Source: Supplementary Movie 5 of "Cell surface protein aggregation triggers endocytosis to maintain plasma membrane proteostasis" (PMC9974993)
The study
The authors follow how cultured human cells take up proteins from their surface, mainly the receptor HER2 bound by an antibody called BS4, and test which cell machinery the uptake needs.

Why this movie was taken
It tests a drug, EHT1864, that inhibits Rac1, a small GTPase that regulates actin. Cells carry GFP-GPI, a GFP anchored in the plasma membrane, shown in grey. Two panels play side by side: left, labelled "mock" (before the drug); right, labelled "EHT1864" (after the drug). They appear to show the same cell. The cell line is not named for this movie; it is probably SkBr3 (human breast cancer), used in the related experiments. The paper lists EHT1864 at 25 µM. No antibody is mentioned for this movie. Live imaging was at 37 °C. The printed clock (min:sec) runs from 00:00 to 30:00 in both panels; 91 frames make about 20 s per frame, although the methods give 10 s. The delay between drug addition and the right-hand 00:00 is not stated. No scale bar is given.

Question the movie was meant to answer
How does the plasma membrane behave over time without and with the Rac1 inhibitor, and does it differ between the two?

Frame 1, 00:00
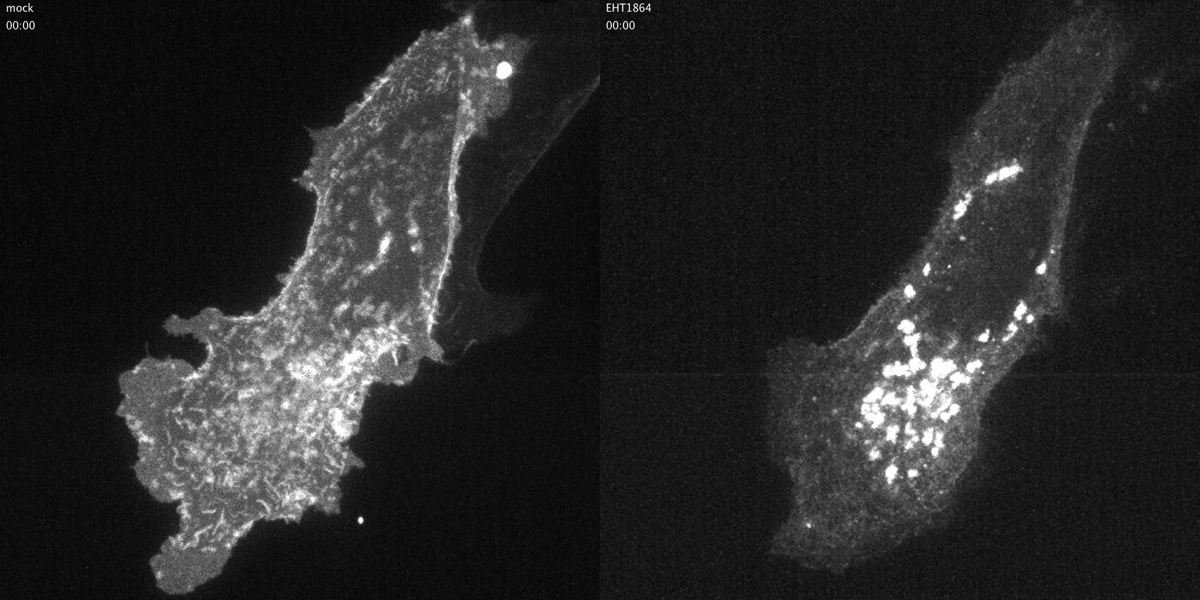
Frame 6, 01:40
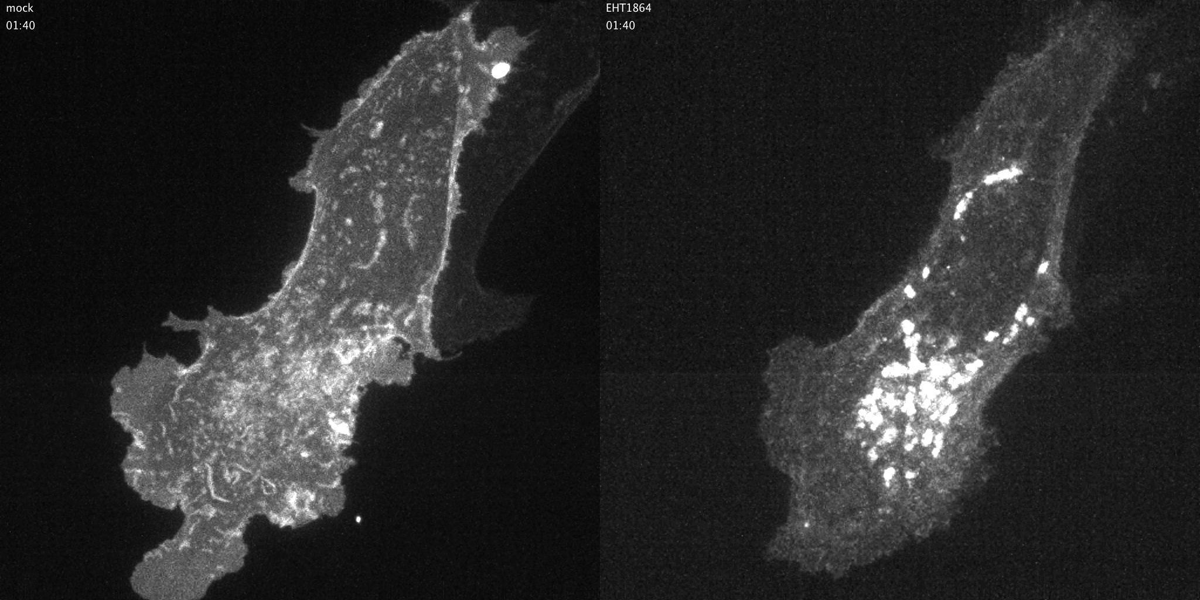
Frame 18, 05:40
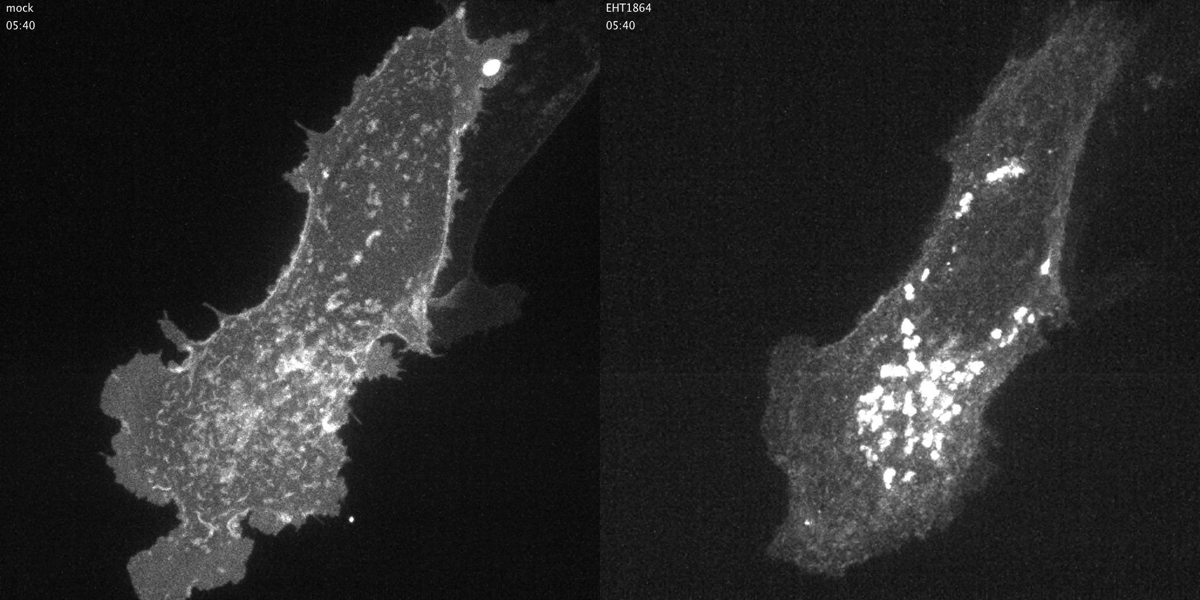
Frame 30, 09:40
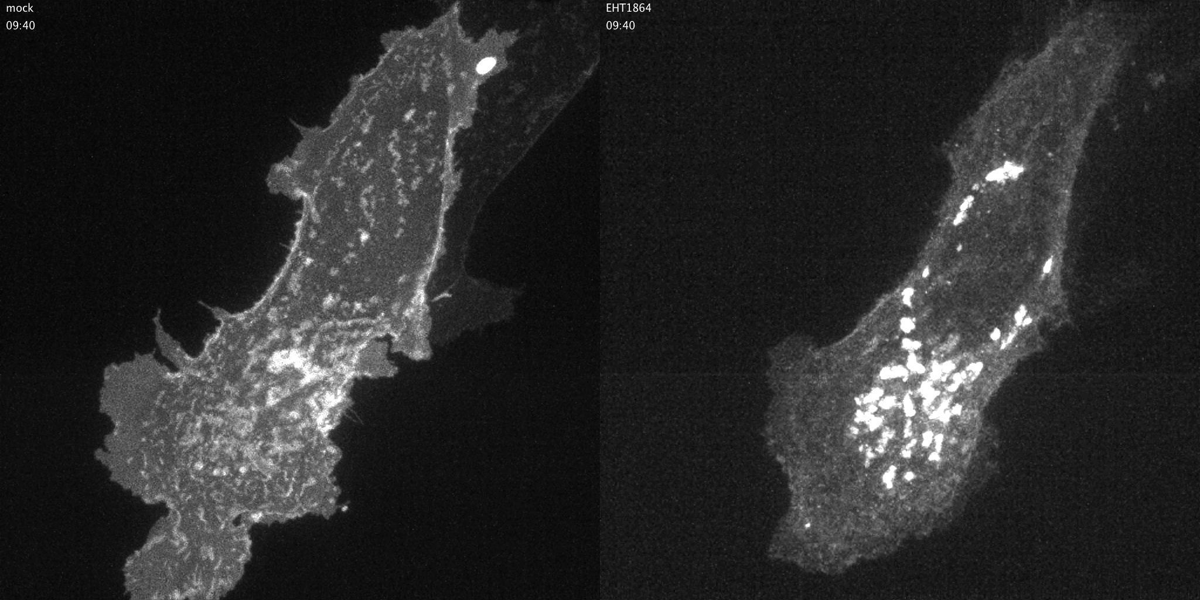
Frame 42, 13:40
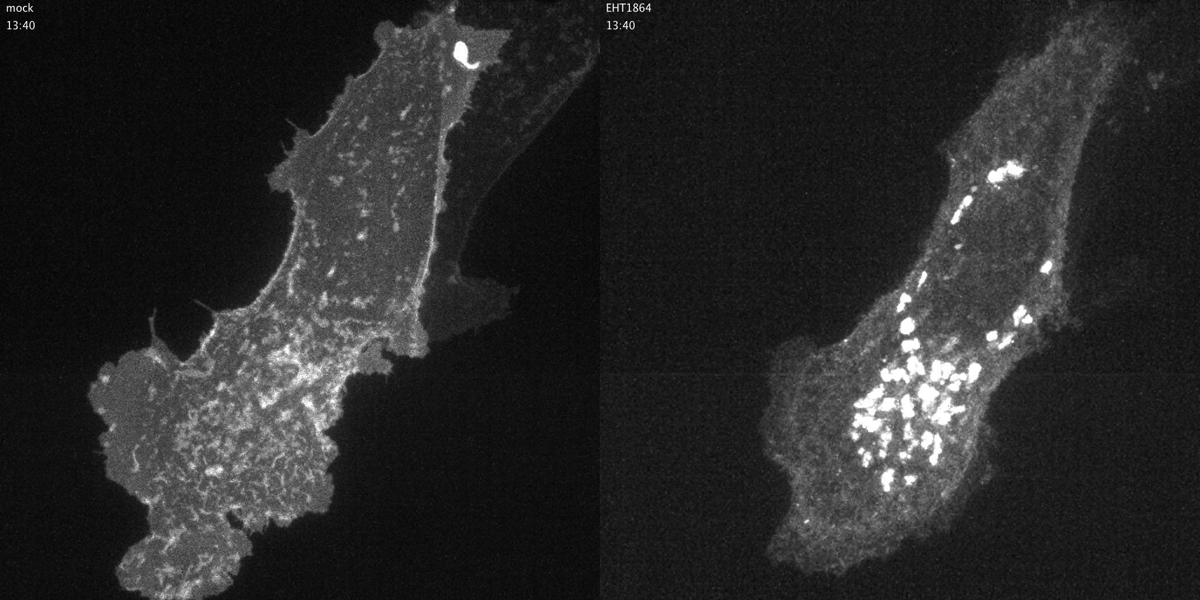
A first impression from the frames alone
Bright perinuclear GFP-GPI clusters with a dim, ridge-free surface, present only in the drug recording. Frames: from 00:00 with drug, GFP-GPI sits in very bright clusters at the wide-end side of the nucleus, in chains along its flanks and at its far pole. No comparable set is seen before the drug. Known: some GPI-anchored proteins enter by Cdc42-dependent routes that do not need Rac1. Inference: uptake could continue while return to the surface slows, moving membrane protein inward. A deeper focal plane or altered display scaling could also reveal pre-existing compartments. The background does not explain the clusters.

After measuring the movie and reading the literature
Bright internal GFP-GPI clusters in the drug recording
In one cell filmed after a Rac1-blocking drug, a surface-anchored fluorescent protein sits in bright clumps around the nucleus while the surface looks smooth and dim, but the clumps are already there in the first drug frame and a drug-free cell in another movie has a similar internal pool, so the drug is not shown to have caused them.

The cause of these clusters cannot be tested here: there is one drug recording (1 of 1 main cell plus a partial neighbour), no vehicle recording, no filmed drug addition and no surface-only or organelle label.

A GPI-anchored GFP should mark mostly the cell surface. Before drug the cell is covered with moving ridges. In the EHT1864 recording the surface is smooth and dimmer, and the strongest signal lies in compact clusters around the nucleus. The clusters are real: they persist while slowly rearranging, with ten-frame overlap of 0.69-0.75 against 0.19-0.31 for the brightest mock pixels.

The panels use different display scales. The camera's fixed pattern gives a right/left gain of about 1.46-1.59. After correction, membrane over the nucleus is roughly 35-45% dimmer than in late mock. Brightness alone does not make the clusters unique. Late mock has 5-20-fold fewer pixels above 228 in time medians and 2-3-fold fewer in single frames, but early mock has more than drug (median 3,348 vs 1,626), and at a threshold of 130 mock always has more. Bright ridges could therefore have hidden such a pool early on. Late mock counts against simple masking: it is dim enough to reveal clusters, yet shows a ribbon-like juxtanuclear patch rather than compact ones. Exposure, plane and projection remain uncontrolled; a nuclear shadow appears only with drug and bleaching is evident only without it.

Internal GFP-GPI pools do not require EHT1864. The Movie 6 cell, filmed just after BS4, has a saturated juxtanuclear pool, and 1 of about 3 cells in Movie 2 has a weaker patch. Movie 4 appears to repeat the Movie 2 cells, leaving two independent fields. Published work agrees: GPI-GFP gathers in Golgi-associated recycling endosomes, and GPI-anchored uPAR enters cells without Rac1 activity.

The clusters are complete when the drug film starts. Area changes by 4% after frame 2 while saturated pixels rise 40%, and the surface does not dim further. Any shift happened, if at all, in an unfilmed gap of unknown length. Slow brightening could be delivery, reduced acid quenching or focus. The low-GFP neighbour's dimmer puncta argue weakly against drug fluorescence.

The paper displays the clusters in Supplementary Fig. 3d but describes only blocked lamellipodia. My best reading is a mainly pre-existing pool made conspicuous by loss of surface ruffles and signal, perhaps with a different plane (about 60%, inferred). Impaired return under Rac1 inhibition is possible (12% for the specific mechanism) but untested.

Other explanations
1. Drug- or Rac1-dependent net inward shift before right-hand 00:00, uptake continuing while return slows (about 20%). For: late mock lacks compact clusters; dimmer surface; saturated area rises 40%. Against: transition not filmed; exposure unknown; surface does not fall during the 30 filmed minutes but rises slightly; early mock has as many or more very bright pixels; n = 1 cell, no vehicle. Uptake and return were not measured.
2. Weak-base drug raising pH of acidic compartments and unquenching GFP (about 10%). For: basic groups on EHT1864 (general knowledge, not looked up); slow brightening of clusters and neighbour puncta. Against: no pH or lysosome marker; focus or delivery would look alike; does not explain surface dimming.
3. Time, light damage or biosynthetic loading after earlier imaging and an unknown delay (about 8%). For: no vehicle second recording. Against: no clear build-up of compact clusters in late mock.
4. Drug fluorescence (about 2%). Against: neighbour with low GFP has puncta at 51 while main-cell clusters clip above about 230. One partial neighbour only.
Noise, stripe or display scaling alone: excluded as the source of the clusters, since they persist and move.

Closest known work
Nearest opened: PMC2579578 (passages). uPAR, a GPI-anchored protein, is taken up constitutively without RhoA, Rac1 or Cdc42 activity (dominant negatives), lies in EEA1 endosomes and recycles. Same: GPI cargo entering without Rac1 activity. Differs: no EHT1864, other cells, no perinuclear build-up in passages read.
PMC7202783 (passages opened): new GPI-anchored GFP gathers in Golgi-associated recycling endosomes before the surface. Same: ordinary internal pool. Differs: no Rac inhibitor.
PMC7617178 (abstract opening only): Cdc42-regulated GPI-AP uptake (GEEC).
PMC5400625 (opened by keyword, no match): EHT1864 in breast cancer lines; growth and signalling.
What is left as new: only the unremarked coincidence of bright perinuclear GFP-GPI and a dim surface in one EHT1864-treated cell. Eight searches of titles and abstracts found no paper on EHT1864 and GFP-GPI distribution; this is not proof of absence.

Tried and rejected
- My first comparison used only late mock and suggested about a ten-fold excess of very bright pixels. Early mock reverses it (3,348 vs 1,626 px >228), and single late frames give only 2-3-fold. Narrowed accordingly.
- Gain sensitivity 1.46-1.59: late-mock result keeps its sign at >228 but not its size; at >130 mock is always larger.
- Growth from zero with drug during filming: rejected.
- Noise or fixed pattern as source: rejected.
- Focus by outline width: inconclusive.
- Exposure from noise-mean slopes: they track display gain, so cannot settle it.
- Surface-to-cluster transfer budget: impossible, clusters clipped.
- Movie 4 as an independent control: rejected, it appears to show the Movie 2 cells.

